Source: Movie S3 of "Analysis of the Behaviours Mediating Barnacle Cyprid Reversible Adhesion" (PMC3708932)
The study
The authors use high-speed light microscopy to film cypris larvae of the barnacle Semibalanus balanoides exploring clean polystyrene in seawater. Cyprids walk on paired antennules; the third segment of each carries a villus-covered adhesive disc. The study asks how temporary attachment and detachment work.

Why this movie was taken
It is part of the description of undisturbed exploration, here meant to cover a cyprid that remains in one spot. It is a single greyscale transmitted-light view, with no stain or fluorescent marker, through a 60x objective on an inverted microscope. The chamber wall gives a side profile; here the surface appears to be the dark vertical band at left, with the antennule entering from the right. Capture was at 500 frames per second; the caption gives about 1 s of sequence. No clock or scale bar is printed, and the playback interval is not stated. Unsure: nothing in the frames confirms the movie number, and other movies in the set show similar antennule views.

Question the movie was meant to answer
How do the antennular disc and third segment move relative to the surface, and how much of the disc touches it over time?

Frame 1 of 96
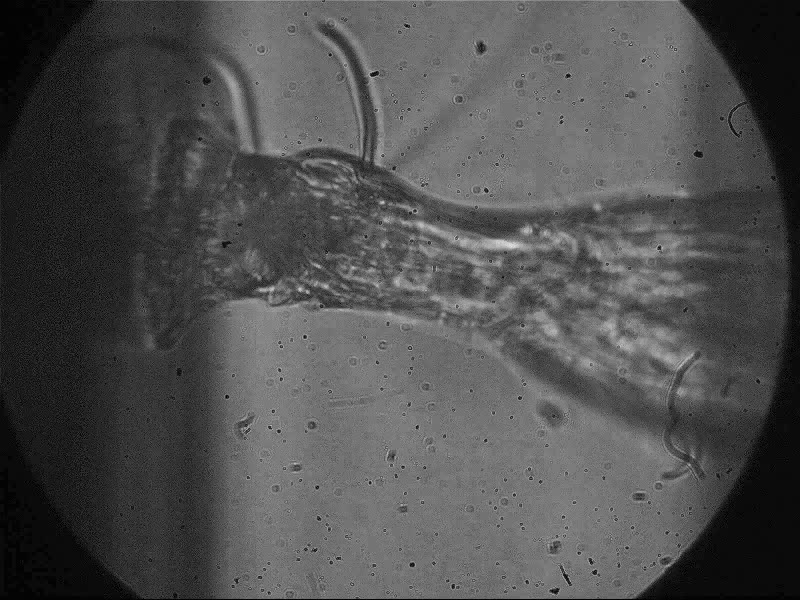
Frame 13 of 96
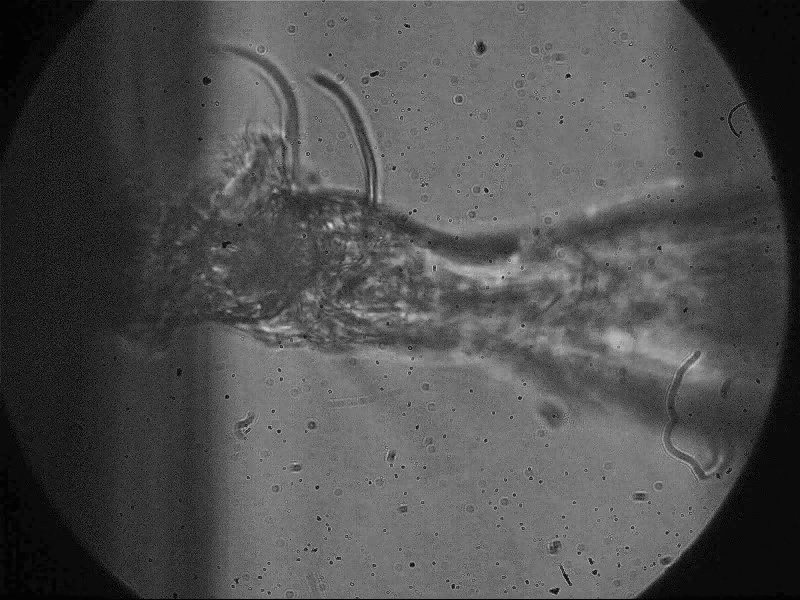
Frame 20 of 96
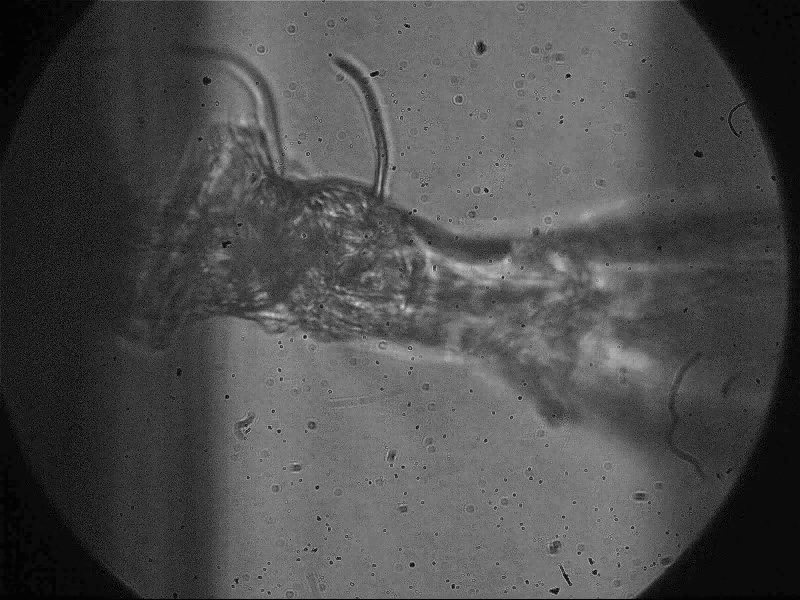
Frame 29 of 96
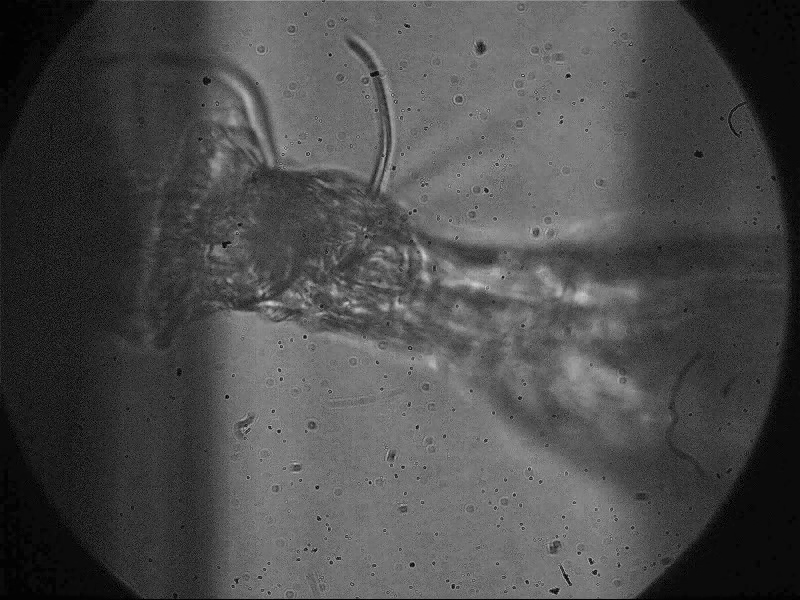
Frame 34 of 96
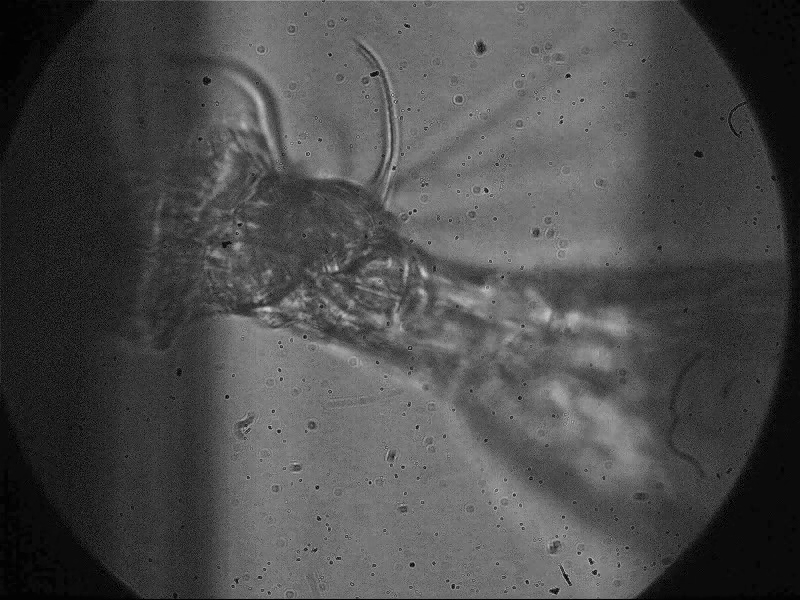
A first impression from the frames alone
The disc survives a steep tilt on one side but releases from a shallow tilt on the other. Seen: the setal-side margin lifts to a steep slant (about 19° in my earlier estimate) around frames 11-17, and the disc rights itself. Release at frames 93-95 starts from only about 7° past parallel, with the opposite margin raised and the setal side as pivot. Inference: geometric slant alone does not set release. The direction of pull, the state of contact or a structural difference between the disc margins may matter more. A disc with a strong and a weak peel edge would give the cyprid a safe way to rock and a separate way to let go. One release cannot separate this from a simple difference in load.

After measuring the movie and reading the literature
Larval foot peels from either edge
In one film a barnacle larva's sticky foot stays on through a steep lift of one edge and later comes off at a shallow tilt after the other edge has lifted; in a sister film the first kind of lift also ends in release, so a safe edge and a weak edge have not been shown.

A barnacle cyprid walks on two antennules, each ending in a soft villus-covered disc. In Movie S3 one disc rocks on a wall and then lets go. The reader saw it hold through a steep slant on the side bearing the setae, then release from a shallow slant of the other sign.

The tests that would decide why, matched pull and imaging of contact from beneath, cannot be run on these films. The cause is therefore untested.

The sequence itself is real, in one movie with one release. The setal half lifts, steepest around frames 11-17, and re-seats; from about frame 57 to 93 its edge stays put. After that peak (frames 21-27, 50-55) the setal half stands 15-32 deg off, depending on method, while the other half lies at 0-4 deg in 5 of 5 fitted frames. Then the opposite edge rises, and the face slants about 4 deg at frame 90 and 6-7.5 deg at frame 93 by two methods. By frame 94 the disc is off the wall and by 95 clear. At about 10 ms per frame (inferred) the final angle is unresolved.

The two slants are not clearly like for like. Before release the face turns about its setal end and the limb has swung some 25-30 deg toward the other side. Half a sole should hold better than an edge, so contact and pull can explain both outcomes. Against this reading, contact in the steepest frames could not be measured: fits at frames 9-17 are ambiguous, and the best whole-disc slant is 18-19 deg, close to the reader's figure.

Movie S2 limits the strong-edge idea. There the same setal-side lift runs from 8 to 74 deg and ends in detachment, so that side can also let go. In S8 a setal-side lift of about 34 deg still holds. Setal-side lifts thus ended in release in 1 of 3 movies. But all 3 passed 7.5 deg without immediate failure, and the single opposite-side lift did not. A difference between margins remains possible, on one event.

The paper, read in full with all four figures, already says that a stationary cyprid rolls its disc (citing S3), that peeling can start at the anterior or posterior fringe, and that a rim alone can hold. It gives no tilt angles and compares no margins; villus density varies little across the disc. In stick insects pull direction is known to switch pads between holding and releasing. What is left as new is a pair of angles in one sequence: a sound observation with a probably ordinary explanation.

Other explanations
1. Margins differing in strength (structural): about 15%. For: 3 of 3 setal-side lifts tolerated past 7.5 deg against 0 of 1 opposite-side lifts. Against: S2 shows that a setal-side lift can lead to release; the paper finds villus density near uniform except around the axial disc seta, which does not exclude asymmetry of velum or stiffness. Load, state and perhaps animal differ.
2. Fringe loosening with time, which the paper reports in a few cases: about 10%. For: the setal edge had been steady for about 0.3 s (inferred clock) before release. Against: the lower edge rises progressively with the limb bent over.
3. Rotation or out-of-plane tilt, or the velum lifting and not the adhesive face: about 10%. For: silhouette only, low contrast in frames 9-17, two fitting methods differ by up to 15 deg on the lifted half. Against: the face line is continuous from lifted to flat half in frames 21 and 50.

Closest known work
Nearest: PMC3708932 (source, opened in full). Same: rolling, peeling from either fringe, edge-only holding. Left as new: only the tilt numbers and the two-sided contrast in one sequence (1 release).
PMC5046945 (opened, passages): stick insect pads hold when pulled and weaken when pushed; adhesion rises sharply below about 30 deg peel angle. Same principle of pull direction; differs in animal, medium and in measuring force.
PMC5361150 (opened, passages): stalked barnacle adhesive glands; no tilt or margin comparison in the passages returned.
PMC9254672 (opened, passages): Wanella cyprid stepping; no tilt or peel side in the passages returned.
PMC3859514 (not opened, abstract): stick insect heel and toe pads with different functions.

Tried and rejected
Automatic ridge trace failed by jumping to inner lines; discarded. Automatic limb-edge trace noisy; replaced by gridded frames. Automatic line search supports the sign and release angle but is ambiguous in frames 1-17 and 32-44, picks inner lines at 85-89, and often meets its search limits. My earlier statement that the reader's 19 deg fits only the lifted half is withdrawn: the search gives 18-19 deg for the whole disc in frames 9-17. S4, S5, S9 views do not allow tilt scoring. No repeated frames in S2, S4, S5, S9 or S3. Dirt specks and wall edge stay in place, so drift is not the cause.

